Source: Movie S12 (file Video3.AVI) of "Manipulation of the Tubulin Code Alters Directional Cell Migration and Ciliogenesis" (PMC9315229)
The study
The authors change the level of tubulin tyrosine ligase (TTL), the enzyme that puts tyrosine back on the end of detyrosinated α-tubulin, in MDCK dog kidney epithelial cells, and test what this does to microtubules, cell migration and epithelial organisation.

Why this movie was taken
It is the control, MDCK cells with normal TTL, for a matching movie of TTL-knockout cells. Cells stably expressing EB1-GFP (grey), a protein that binds growing microtubule plus ends, were grown in Matrigel for 7 days into cysts, in which apical surfaces face a central lumen. Part of one cyst is shown in a single panel, imaged live by fluorescence microscopy at 37 °C. The apical and basal sides are not labelled in the frames. Arrows were added by the authors to point out EB1-GFP spots. The printed clock runs from 0 to 57 s over 20 frames, about 3 s apart (the legend says 51 s). Scale bar 20 µm.

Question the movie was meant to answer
Do EB1-GFP spots move in cells of a cyst, and if so in which directions and how fast?

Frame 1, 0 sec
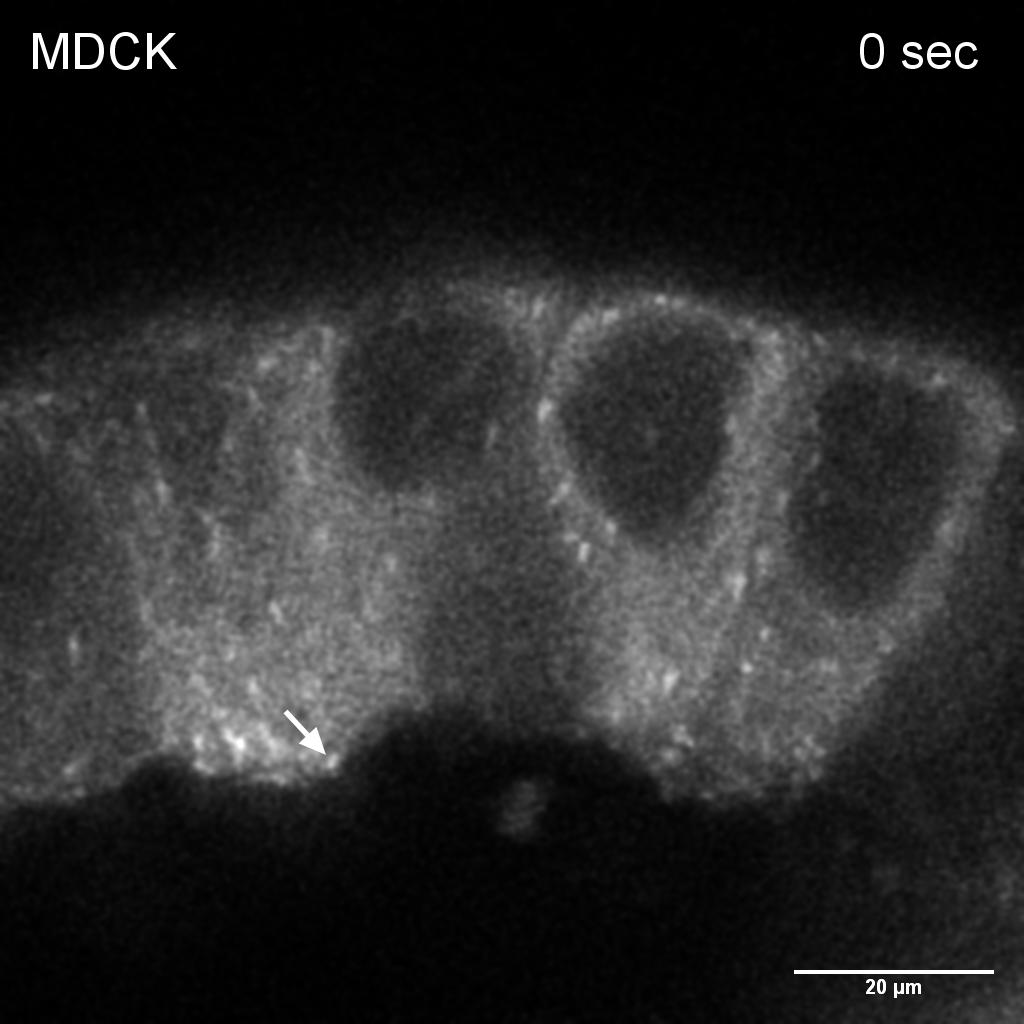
These polarised MDCK cells form the one-layered wall of a cyst, each with an apical surface on the lumen and a basal surface on the Matrigel. I infer that the scalloped border facing the dark cavity is apical and the smooth convex outer border is basal; the nuclei, seen as ovals from which EB1-GFP is largely excluded, sit toward that outer side.

EB1 recognises the GTP-tubulin-like cap of a growing microtubule, so it forms a comet at the plus end while growth lasts and disperses when growth stops. In columnar epithelia generally, many microtubules run along the apicobasal axis, with minus ends anchored apically and plus ends toward the base, alongside a more mixed apical network. TTL retyrosinates α-tubulin after microtubules disassemble; this control shows growth with normal TTL.

Here the cells carry short EB1-GFP spots above a diffuse pool of probably unbound protein. Some spots line the lateral borders and the narrow cytoplasm beside nuclei, consistent with growth along the cell's length. The densest cluster lies beneath one cell's luminal membrane, and the arrowed spot is at its edge, suggesting that plus ends also grow at the apical cortex. A single frame cannot give direction or speed; the following frames must.

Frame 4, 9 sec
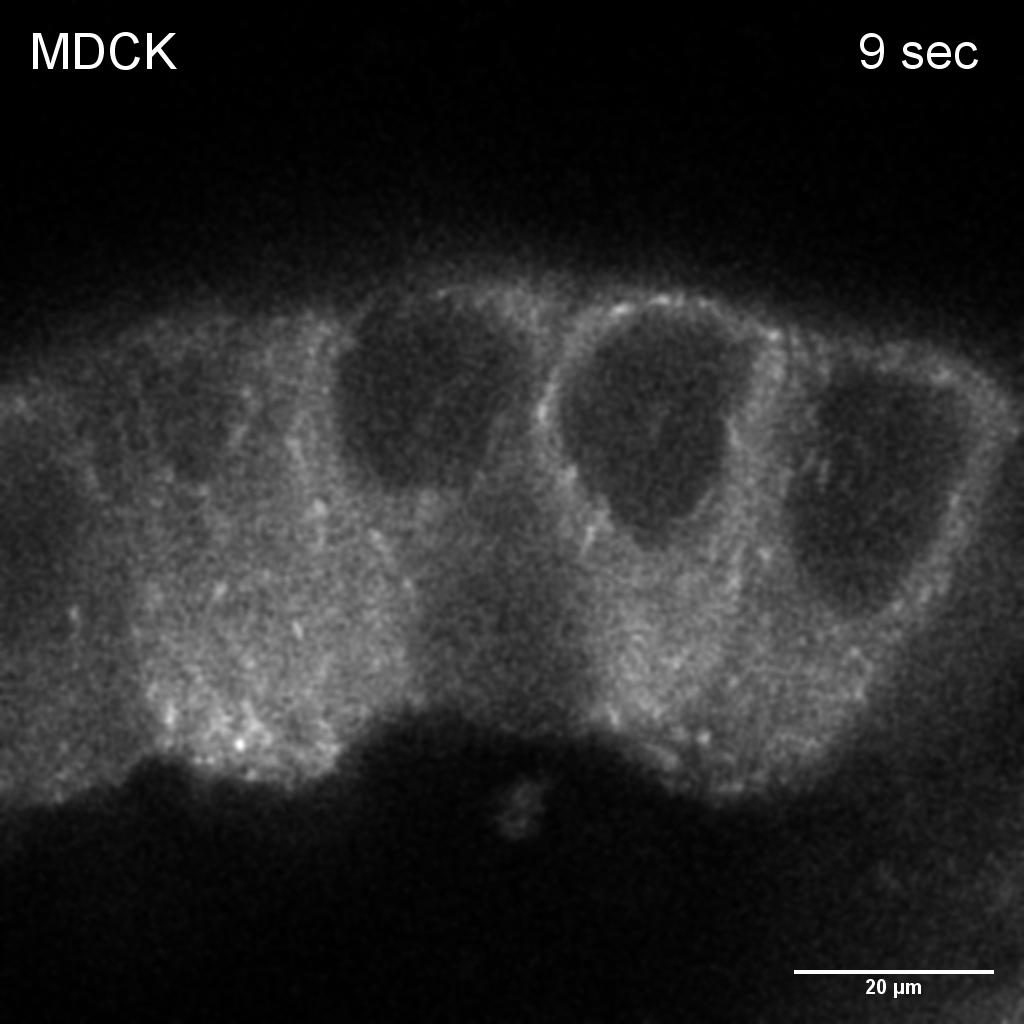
The cells are elongating microtubules away from the lumen, which answers part of the question. In the cell bodies, three EB1-GFP comets can be followed: one in the left neighbour and two in the central cell, near its nucleus. Each advances step by step toward the inferred basal side, covering about 3 µm in 9 s, or roughly 0.3 µm/s, while nuclei and luminal border stay put, so this is not tissue drift. EB1 itself is not carried along; it keeps rebinding the newly added tubulin as older lattice loses it. This fits plus ends pointing basally, though three comets do not establish the overall bias.

The apical cortex behaves differently. The arrowed spot shifts less than 1 µm by 6 s, and by 9 s it is no longer distinct and its arrow is gone; its plus end probably stalled at the cortex or left the focal plane. A brighter spot in the cluster stays nearly fixed, perhaps a subapical centrosome or successive comets seen end-on.

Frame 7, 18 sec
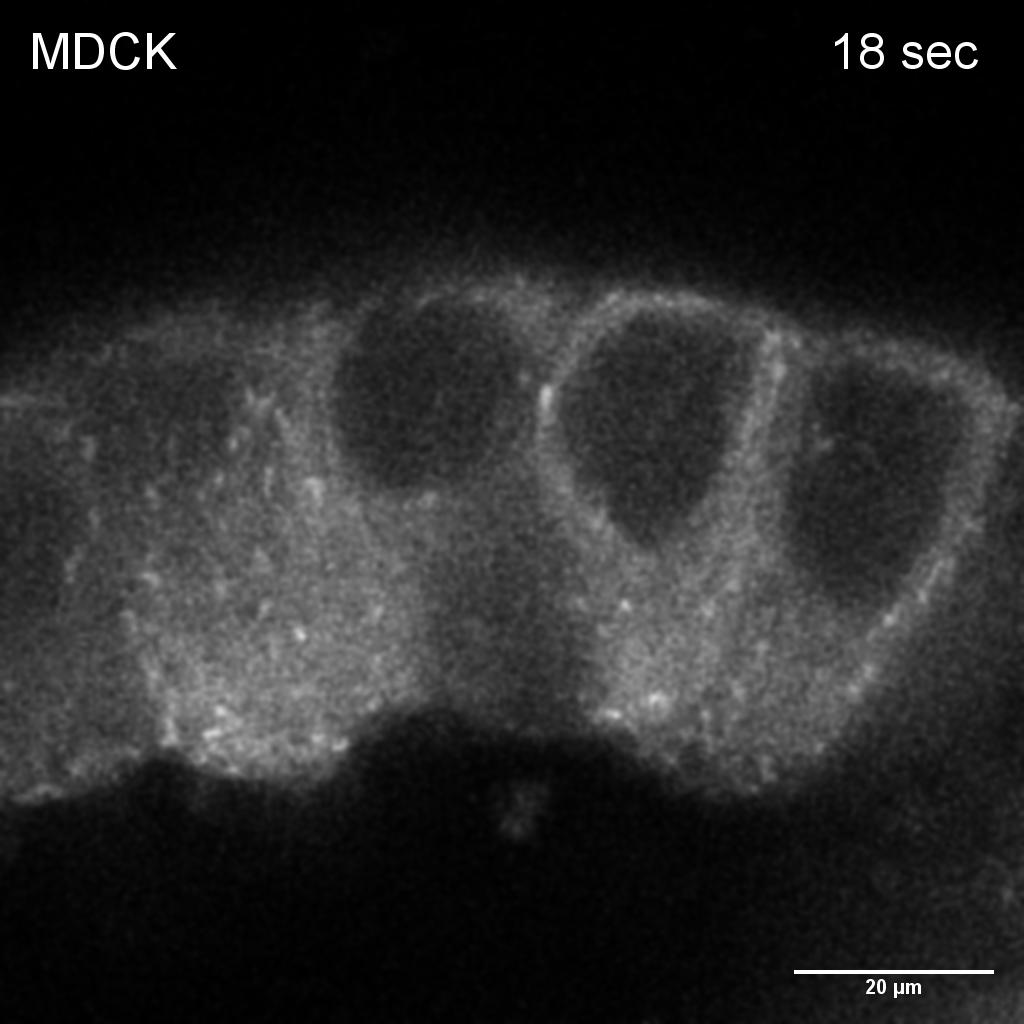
The cells keep extending microtubules toward the inferred basal side, but plus ends in the same cytoplasm now differ in behaviour. In the left neighbour, one EB1-GFP comet advances about 5 µm basally in 9 s, near 0.5 µm/s if it is a single tip. In the central cell, another covers nearly 2 µm by 15 s along an oblique path toward the nuclear side, then is lost by 18 s, through catastrophe, pausing or leaving focus. A spot in mid-cytoplasm hardly moves throughout, so it may be a tip growing through the focal plane or a non-comet accumulation.

At the apical cortex, the bright fixed spot persists to 12 s but is no longer distinct by 15 s. This weakens my centrosome suggestion, although a centrosome could have left focus. New spots appear there and beneath the luminal membrane of a cell to the right, consistent with local turnover of growing ends, but no consistent direction can be read.

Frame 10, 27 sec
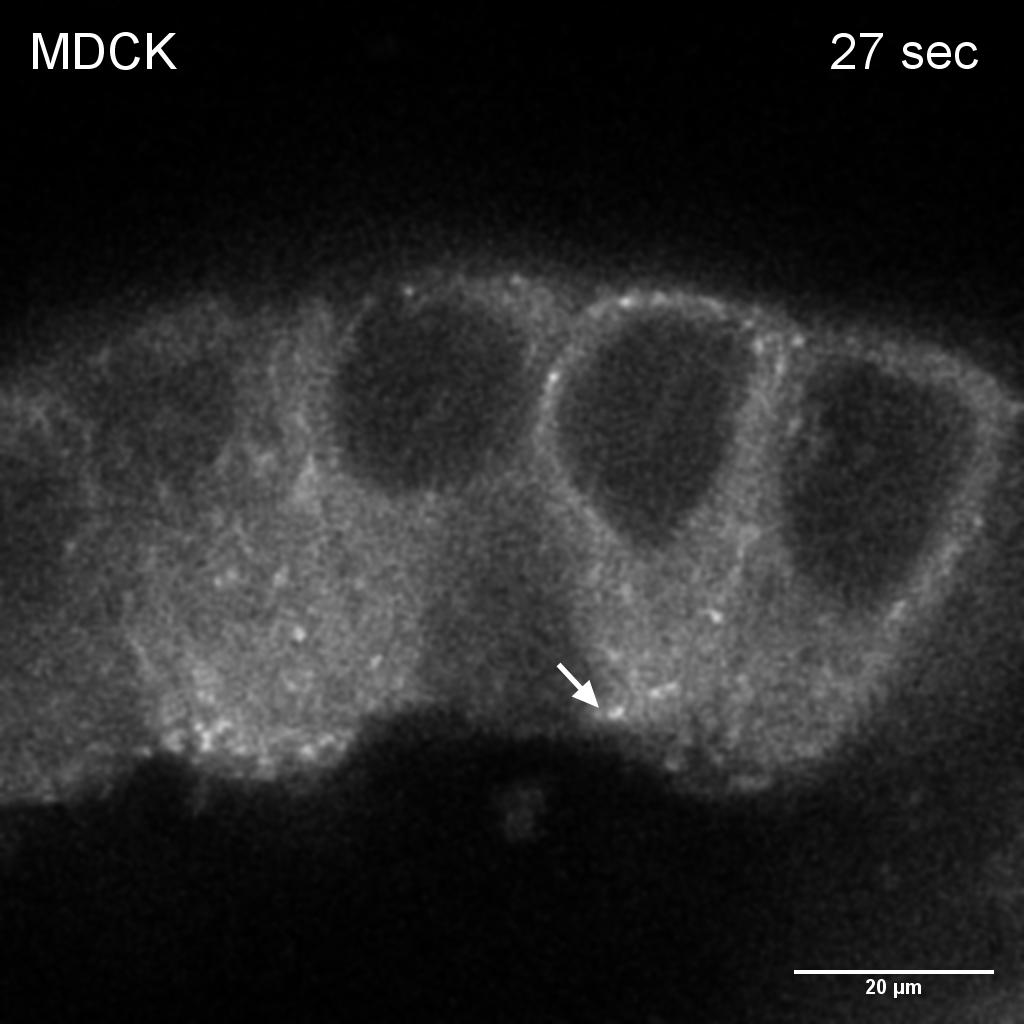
The cells are still adding tubulin at basally directed plus ends, and growth also persists in the thin cytoplasm squeezed beside a nucleus. There, an EB1-GFP comet hugging the nuclear edge barely moves from 18 to 21 s, then advances nearly 2 µm basally by 27 s, about 0.3 µm/s if it is one tip. That fits a pause followed by renewed growth. In the left neighbour, the comet followed earlier slows to about 0.2 µm/s over the same 9 s, still heading basally.

In the central cell, the mid-cytoplasmic spot is still in place after dimming at 24 s. A tip growing through the focal plane should cross it within seconds, so that explanation weakens; a stable EB1 accumulation, perhaps at a centrosome, is more likely. A few neighbouring spots also stay put over 3 to 6 s.

At the apical cortex, the spot arrowed at 24 s has held its place to within about 0.4 µm since 18 s, so it behaves like a lasting cortical accumulation or successive tips ending at one site. By 27 s the arrow has moved toward the neighbouring cell, to where only a faint shoulder of signal lies; any tip leaving the bright spot is not yet resolved. The apical cluster in the central cell rearranges without a shared direction.

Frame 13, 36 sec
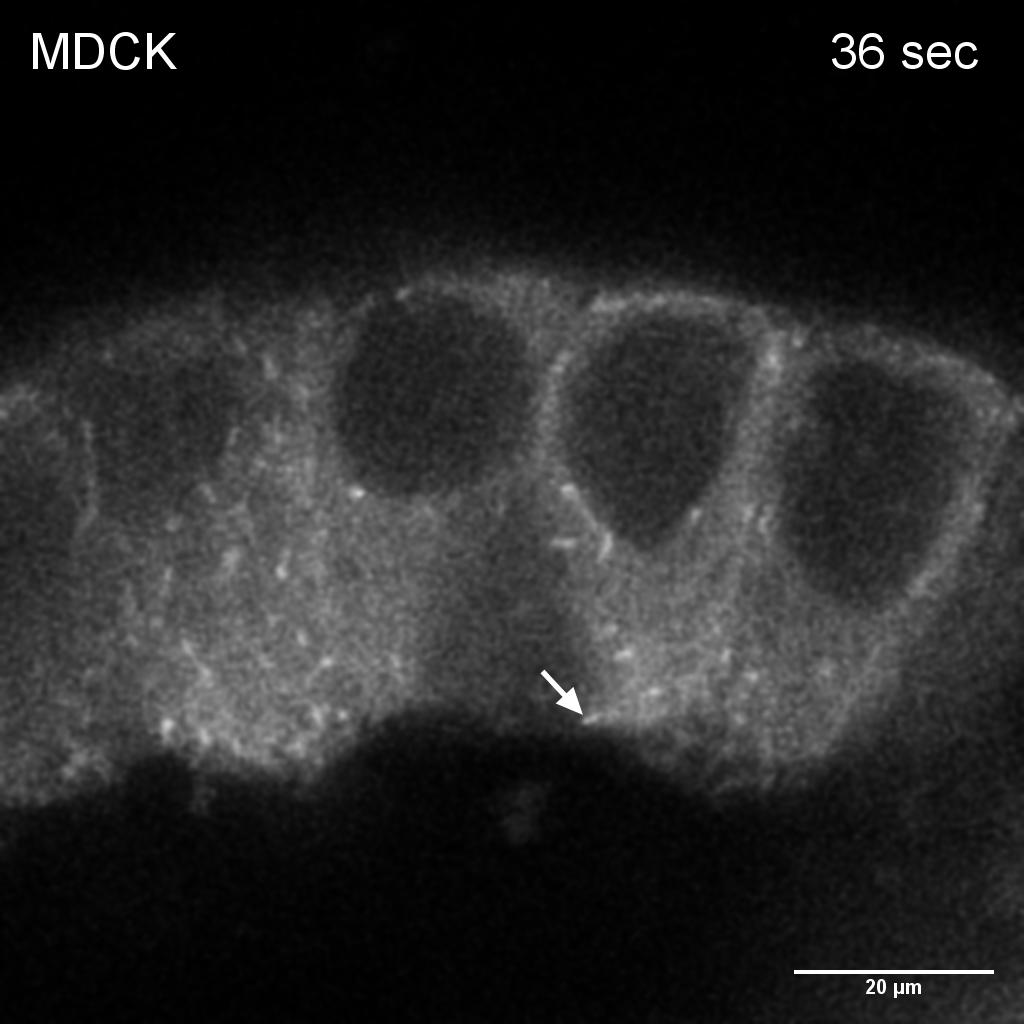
The cells keep growing microtubules basally, and one also grows across the cytoplasm, while the luminal cortex of the arrowed cell holds EB1-GFP almost in place. The spot arrowed at 24 s has not moved by 33 s and is lost by 36 s. The arrow now marks a second, fainter spot, first distinct at 30 s about 2.5 µm nearer the neighbouring cell. From 30 to 36 s that spot shifts only about 0.4 µm, mainly toward the luminal membrane. A tip could have run quickly between the two sites and then stalled against the cortex, but separate short-lived tips fit as well.

In the same cell, a short comet lying crosswise near the lateral border edges about 1 µm toward the nuclear side from 30 to 36 s, near 0.2 µm/s. Others between and beside the nuclei advance about 1 µm basally from 33 to 36 s, near 0.3 µm/s. In the central cell, a comet just above the luminal cortex sets off basally over the same 3 s, with its bright head on the basal side, as expected of a growing plus end.

More elongated comets are visible by 33 to 36 s, while the earlier nuclear-edge comet dims. A slight focus change could cause both, so I would not infer increased growth. The mid-cytoplasmic spot is indistinct at 33 s, with a faint one near its place at 36 s, leaving its identity open.

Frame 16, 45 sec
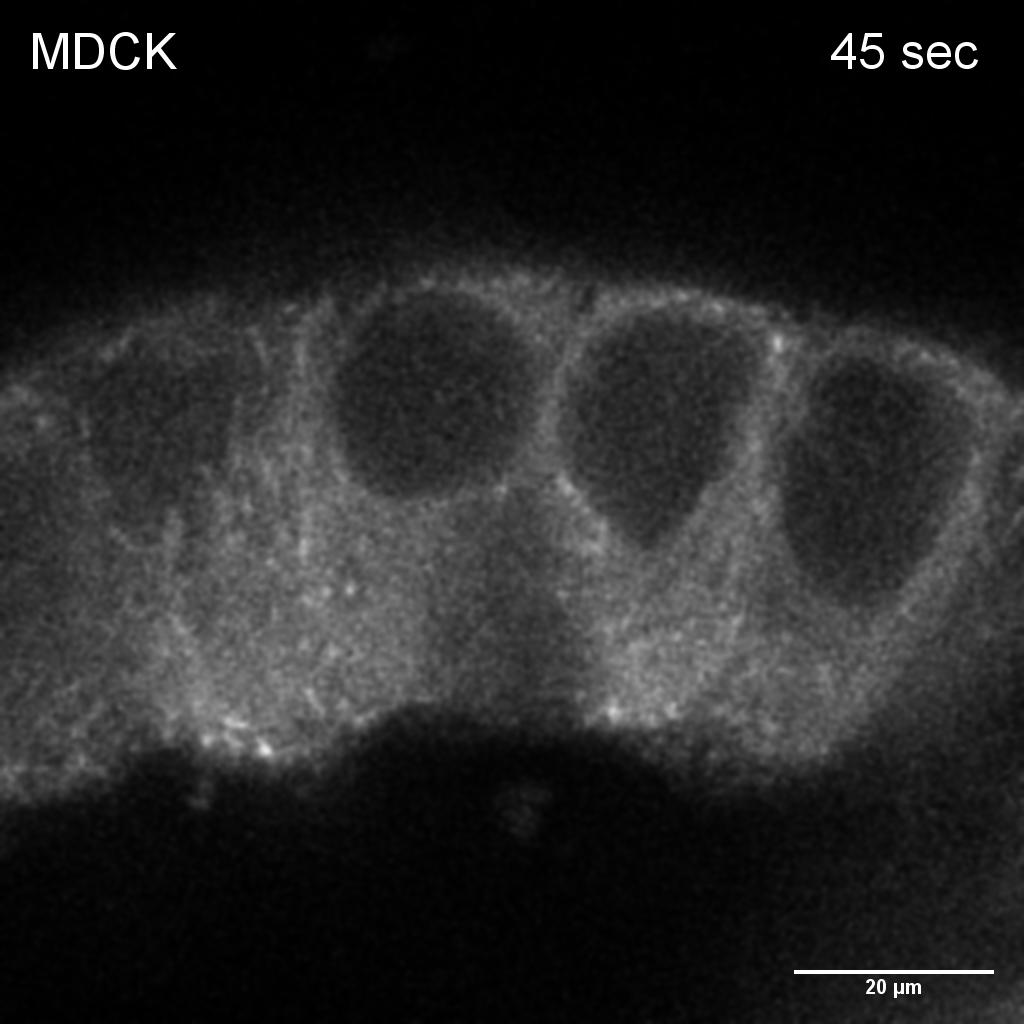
The central cell keeps EB1-GFP concentrated at its luminal cortex while microtubules still grow basally from just above it. The comet that set off there advances about 1.5 µm basally from 36 to 42 s and nearly 1 µm more by 45 s, near 0.25 µm/s, with its head basal and a tail trailing toward the lumen. One subapical spot brightens by 42 to 45 s and creeps just under 1 µm basally from 39 s. The luminal border itself recedes basally by about 0.7 µm from 36 to 45 s while nuclei keep their places, so this spot is probably held at the membrane rather than growing freely. A stable accumulation, or several tips ending together, is likelier there.

In the arrowed cell, the marked tip stays put through 39 s and is only a faint remnant at 42 s, probably because it stopped growing near the lateral border or left focus. The brighter spot about 2 µm behind it, close to where the arrow began, persists to 45 s.

Beside that cell's nucleus, one spot creeps about 1 µm basally by 42 s. The central cell's comet at the nuclear edge stays put, then fades, and the crosswise comet also disappears. By 45 s, faint apicobasal streaks replace some spots and the left neighbour's nucleus is better outlined. With the receding border, this points to a gradual shift of cell or focus, not a general halt in growth.

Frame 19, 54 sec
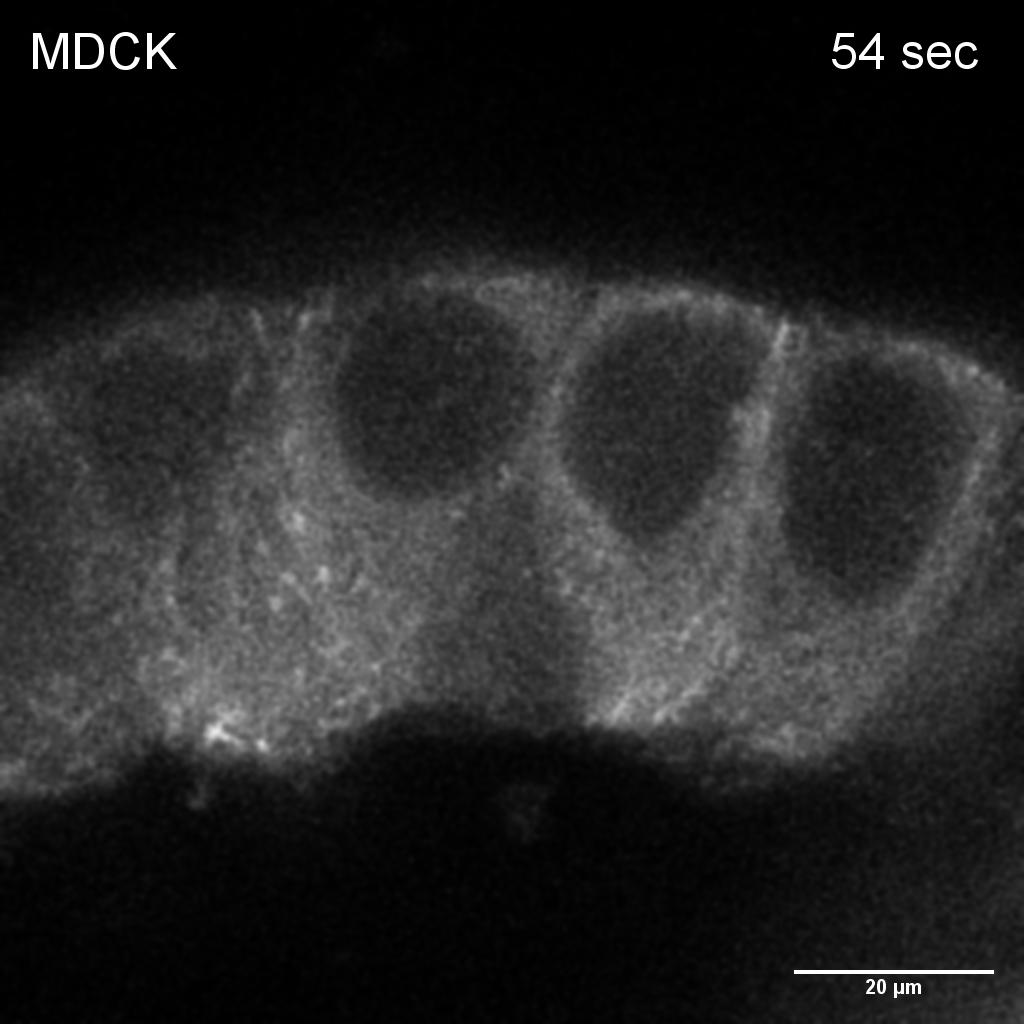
The cells continue basally directed growth while their luminal cortex keeps a dense, changing set of EB1-GFP spots. In the central cell, the comet above the apical cluster advances nearly 1 µm basally from 45 to 48 s, about 0.3 µm/s, and a spot on the same path reaches about 1 µm farther by 54 s, so one tip has probably grown throughout. Higher in the same cell, another spot appears to move about 2 µm obliquely basally from 48 to 54 s, near 0.3 µm/s if it is one tip. In the dim cell between the central and arrowed cells, a small comet below the nucleus also advances about 2 µm basally from 45 to 54 s, so its faint cytoplasm does contain growing ends.

At the central cell's apical cortex, two spots hold their places. From 51 s, one becomes a brighter focus with short arms. That could be microtubule ends converging at the cortex or new ones leaving an organising site; no arm is seen extending steadily enough to decide.

The arrowed cell replaces its apical spot with oblique streaks from the luminal surface, and a streak about 3 µm long forms at a lateral border near the base. Both suggest EB1 on aligned or overlapping microtubules, though a focal shift could contribute.

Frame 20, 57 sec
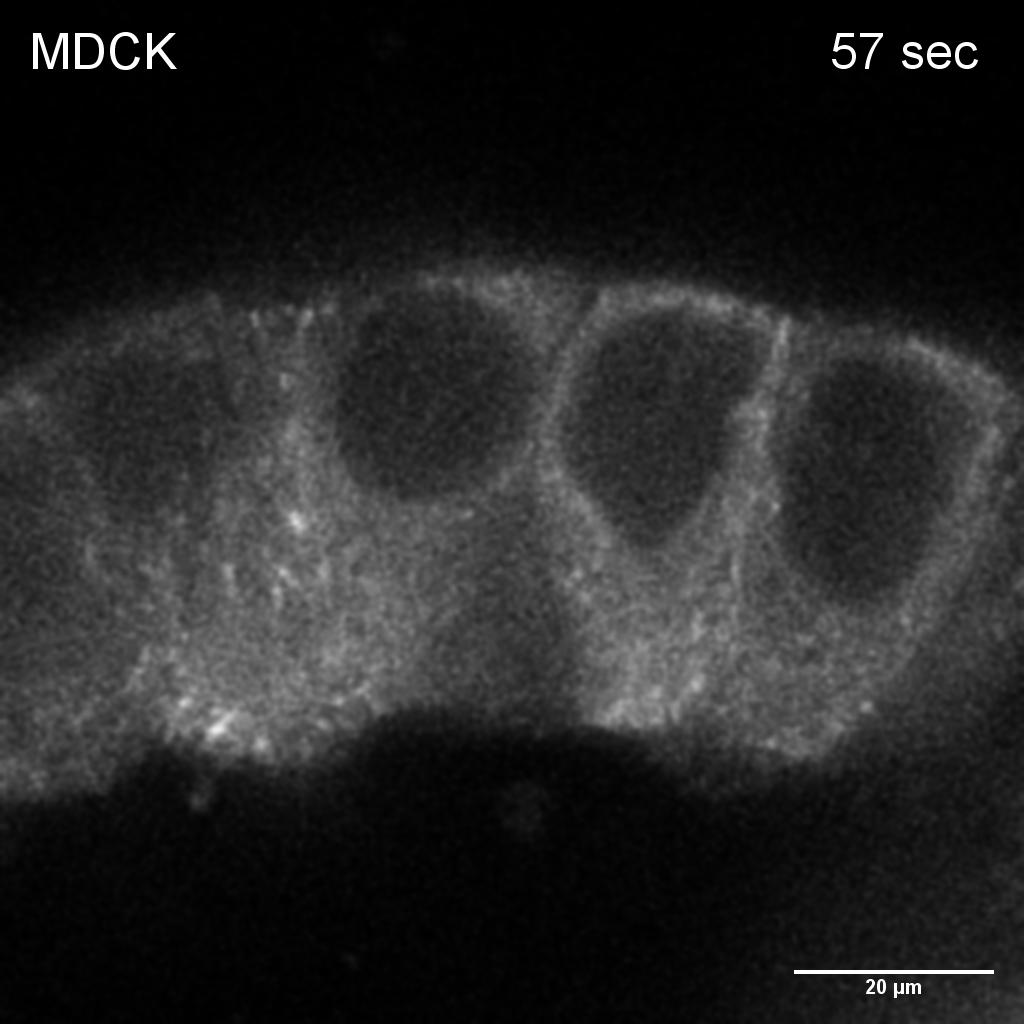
The cells keep EB1 at the luminal cortex and in the cytoplasm, but this last interval shows little directed growth. In the central cell, a mid-cytoplasmic spot brightens in place and nearby spots shift by no more than about 1 µm. A short apicobasal streak also appears beside them, too late to follow.

The two apical spots hold their positions, while the brighter one loses its arm toward its neighbour and keeps one pointing obliquely into the cytoplasm. Such quick loss argues against a fixed radial array and fits short-lived ends around a lasting EB1-rich site; what anchors that site is unknown. In the arrowed cell, small spots replace the oblique streaks, and changed nuclear outlines there suggest a focal shift contributes.

Overall, most spots that can be followed moving run basally, typically at 0.2–0.3 µm/s and at up to about 0.5 µm/s over short stretches; very few run apically, and many are near-stationary, including those arrowed at the luminal cortex. That fits microtubules with plus ends toward the base, as expected from the apical minus-end anchors known in MDCK cysts (PMC5356440), although paths leaving the focal plane are missed.

